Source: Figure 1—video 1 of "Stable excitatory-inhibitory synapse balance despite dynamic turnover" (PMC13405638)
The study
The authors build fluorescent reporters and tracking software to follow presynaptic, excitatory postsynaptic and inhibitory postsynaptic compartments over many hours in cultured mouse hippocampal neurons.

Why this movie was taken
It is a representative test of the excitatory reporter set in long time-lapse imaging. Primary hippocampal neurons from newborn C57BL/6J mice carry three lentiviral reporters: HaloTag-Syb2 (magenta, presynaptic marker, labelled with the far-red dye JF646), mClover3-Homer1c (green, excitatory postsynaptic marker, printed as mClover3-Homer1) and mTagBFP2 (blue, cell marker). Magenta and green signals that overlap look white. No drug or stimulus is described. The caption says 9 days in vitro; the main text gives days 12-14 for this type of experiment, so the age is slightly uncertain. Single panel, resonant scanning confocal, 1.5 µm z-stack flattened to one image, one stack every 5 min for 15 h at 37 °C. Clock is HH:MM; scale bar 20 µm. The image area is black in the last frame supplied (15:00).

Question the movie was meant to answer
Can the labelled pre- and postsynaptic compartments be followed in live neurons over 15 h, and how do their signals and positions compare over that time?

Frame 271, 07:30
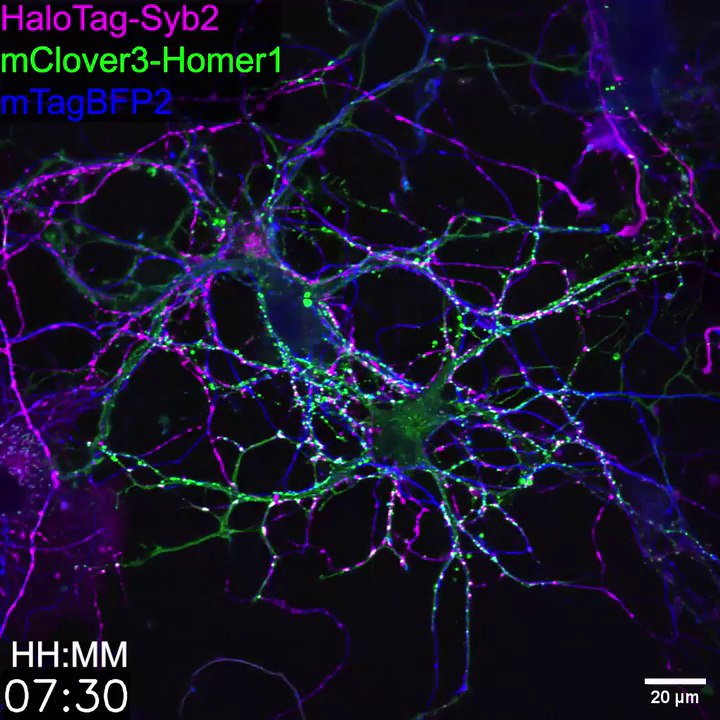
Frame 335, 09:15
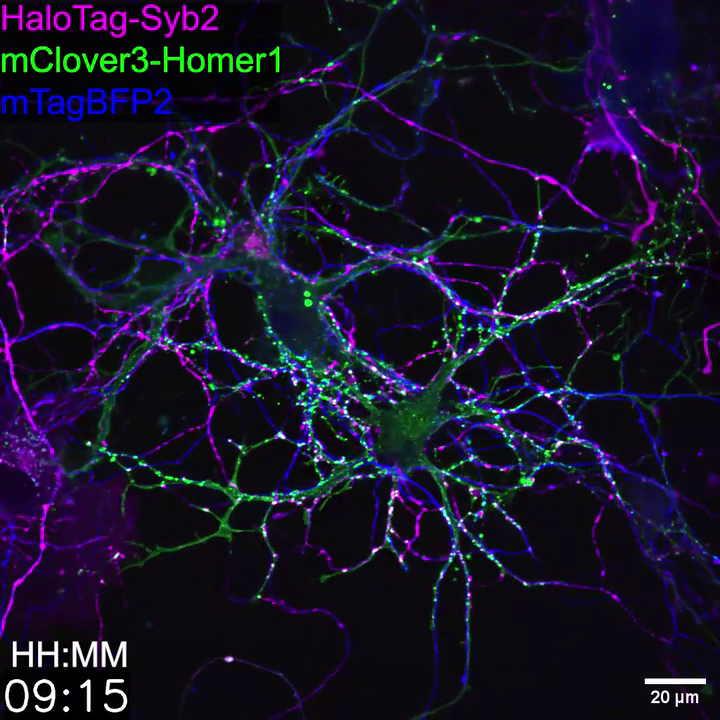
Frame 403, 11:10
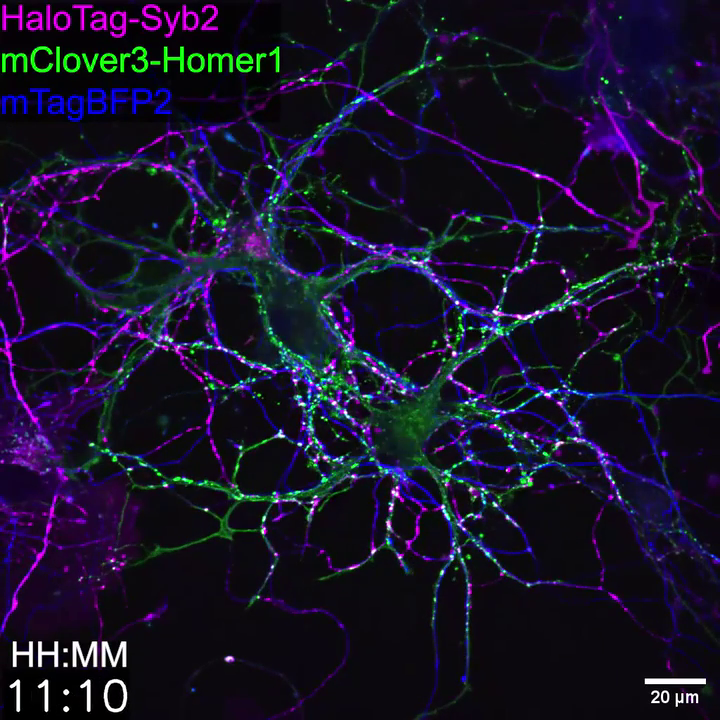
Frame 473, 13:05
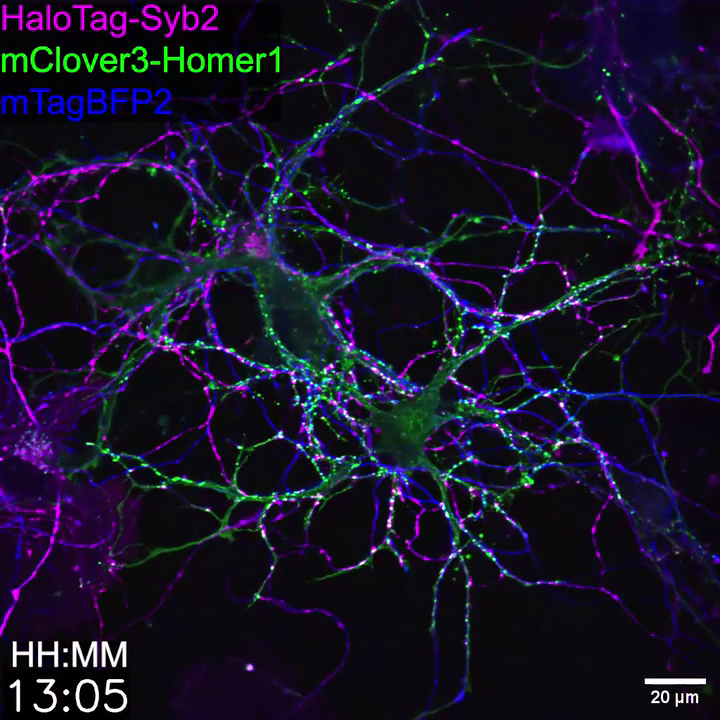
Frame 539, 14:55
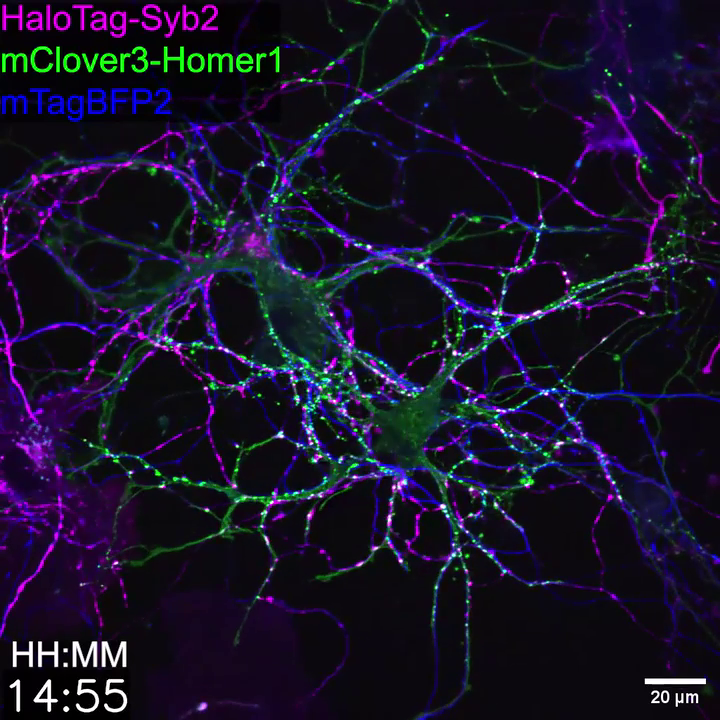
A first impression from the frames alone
Homer1c clusters at a dendrite tip within minutes of an axon arriving and stays after the growth cone leaves. Seen: the tip carries only diffuse Homer1c until the Syb2-rich growth cone reaches it at about 06:05-06:10. A Homer1c punctum is detectable by about 06:20, brightens, and keeps overlapping Syb2 to 14:55, after the growth cone has paused, been released and moved on. Known from other work: adhesion contacts can recruit vesicle proteins and scaffold within minutes to hours. Inference: this may be an excitatory contact assembling en passant behind an advancing growth cone, with the dated scaffold signal following axon arrival. It is a single event in a flattened image.

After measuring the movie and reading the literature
Scaffold spot forms where a passing axon crosses
In one event, about a quarter of an hour after a growing axon's tip touched a thin dendrite tip, a spot of the excitatory-synapse scaffold Homer1c appeared at the touching point, brightened over hours and stayed after the axon tip moved on, as a new synapse might, though function was not tested.

The tests that would settle this cannot be run on the movie: depth at the site, an active-zone or activity marker, and a rate over many contacts. The test of attachment, co-movement of spot and axon, gave no support (r 0.02). What follows is one event.

A thin dendrite tip carrying weak Homer1c stands free for six hours. A Syb2-rich growth cone touches it at 06:00-06:05 and lies over it by 06:10. A compact Homer1c spot is visible at 06:20, flickers, is mostly clear from 06:40, and remains to 14:55, long after the growth cone has gone. The first reader's dates hold. The word 'diffuse' needs care: the tip was a brighter bulb early on, and weak swellings lay in it just before contact.

The spot is not colour leak (green 5-9 on the axon beside it, against 142 then 181) or display gain (the shaft does not brighten). Integrated tip green at 06:15-06:35 is no higher than at contact, so the first spot could be compaction. It rises above 5000 after 10:00, so protein is added later. No bright spot travelled up the shaft.

The axon side is weaker than I first wrote. Until 10:00 the crossing is not special among positions on that axon (rank 3 of 15 to 7 of 22). From 10:00 it is among the two brightest (1 of 29, 2 of 31). Two other fixed Syb2 sites have no Homer, so a standing Syb2 spot does not by itself mark a contact.

Comparison inside the movie is small. One uncrossed tip never gains a lasting spot in 15 h. A second crossed tip does, but its axon was there from the start and other puncta drift nearby, so it supports crossing as a location, not arrival as a trigger.

The best explanation is a nascent excitatory contact forming en passant, about 65% likely as a structural contact. Order, growth and persistence are seen. Adhesion, causation and function are untested. A 1.5 µm stack limits the depth rival without removing it.

The source paper already reports growth cones forming contacts with Homer1c compartments, at another site (Fig 1K), and Fig 1J shows this site unmarked before and after. The nearest outside paper opened shows neuroligin1 gathering within minutes of growth-cone contact. What is left as new is one dated Homer1c delay at a bare tip behind a growth cone that moves on: a tidy example of a known kind of event.

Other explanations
1. Chance overlap at different depths (12%): for it, no co-movement and Syb2 not distinct at the crossing for the first 3-4 h. Against it, coincident onset, 8.5 h persistence, and a stack of only three 0.5 µm steps (1.5 µm, flattened by extended depth of focus).
2. Pre-existing Homer1c compacted or moved in (15% as the whole story): weak swellings lie in the tip just before contact, and integrated green at 06:15-06:35 is not above that at contact. At the second tip moving puncta pass near the site. Against it, no bright spot travels to the event tip (a shaft punctum reached only about y 203 and went back), and the total later rises. Transport faster than 5 min would be missed.
3. Spontaneous tip cluster unrelated to contact (7%): none lasted in 6 h before contact, or in 15 h on 1 uncrossed tip; too few tips for a rate.
4. Codec or colour leak (under 2%): green on the adjacent axon is 5-9; simulated leak raises apparent Syb2 by 10-25% in a 3x3 box but not in the 9x9 box used.

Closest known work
PMC13405638 (source, opened): same culture and reporters; growth cone forming a Syb2/Homer1c co-cluster (Fig 1K). Left as new: the dated delay at a bare tip, and the growth cone moving on.
PMC2694798 (opened; nearest outside paper): growth cone-dendrite contact in cortical neurons; neuroligin1 accumulates on average in 75 s (5 of 9 events) or about 8 min (2 of 9), apparently from a diffuse pool; PSD-95 described as coalescing with variable timing. Differs: not Homer1c, 4-6 DIV, 1-2 h imaging.
PMC4049477 (opened): vesicle proteins recruited to neuroligin-1 contacts, fluctuating over minutes to hours. Differs: HEK-cell partner, presynaptic side.
PMC6785539 (opened): YFP-Homer1c and PSD-95 live, but synapse loss after axon cutting.
PMC3197663 and PMC3049770: abstract openings only.
Friedman et al. 2000, on the time course of new excitatory synapses, is the obvious comparator; seen only as a citation, not read.

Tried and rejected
Syb2 held at the crossing from 07:30 (my earlier claim, from a ratio using the best of three positions and six flank positions): withdrawn after ranking all sampled positions. Second tip as a repeat of arrival then Homer: withdrawn, its axon was present at 00:00. Co-movement: no correlation, and the axon-line estimate barely moves. Small-box Syb2 peak: dropped after the colour-subsampling simulation. Syb2 ratio before contact: meaningless, no axon there. Left tip near x 110, y 575 and right-hand network: too crowded or already punctate. Fig2 videos: no isolated case seen.

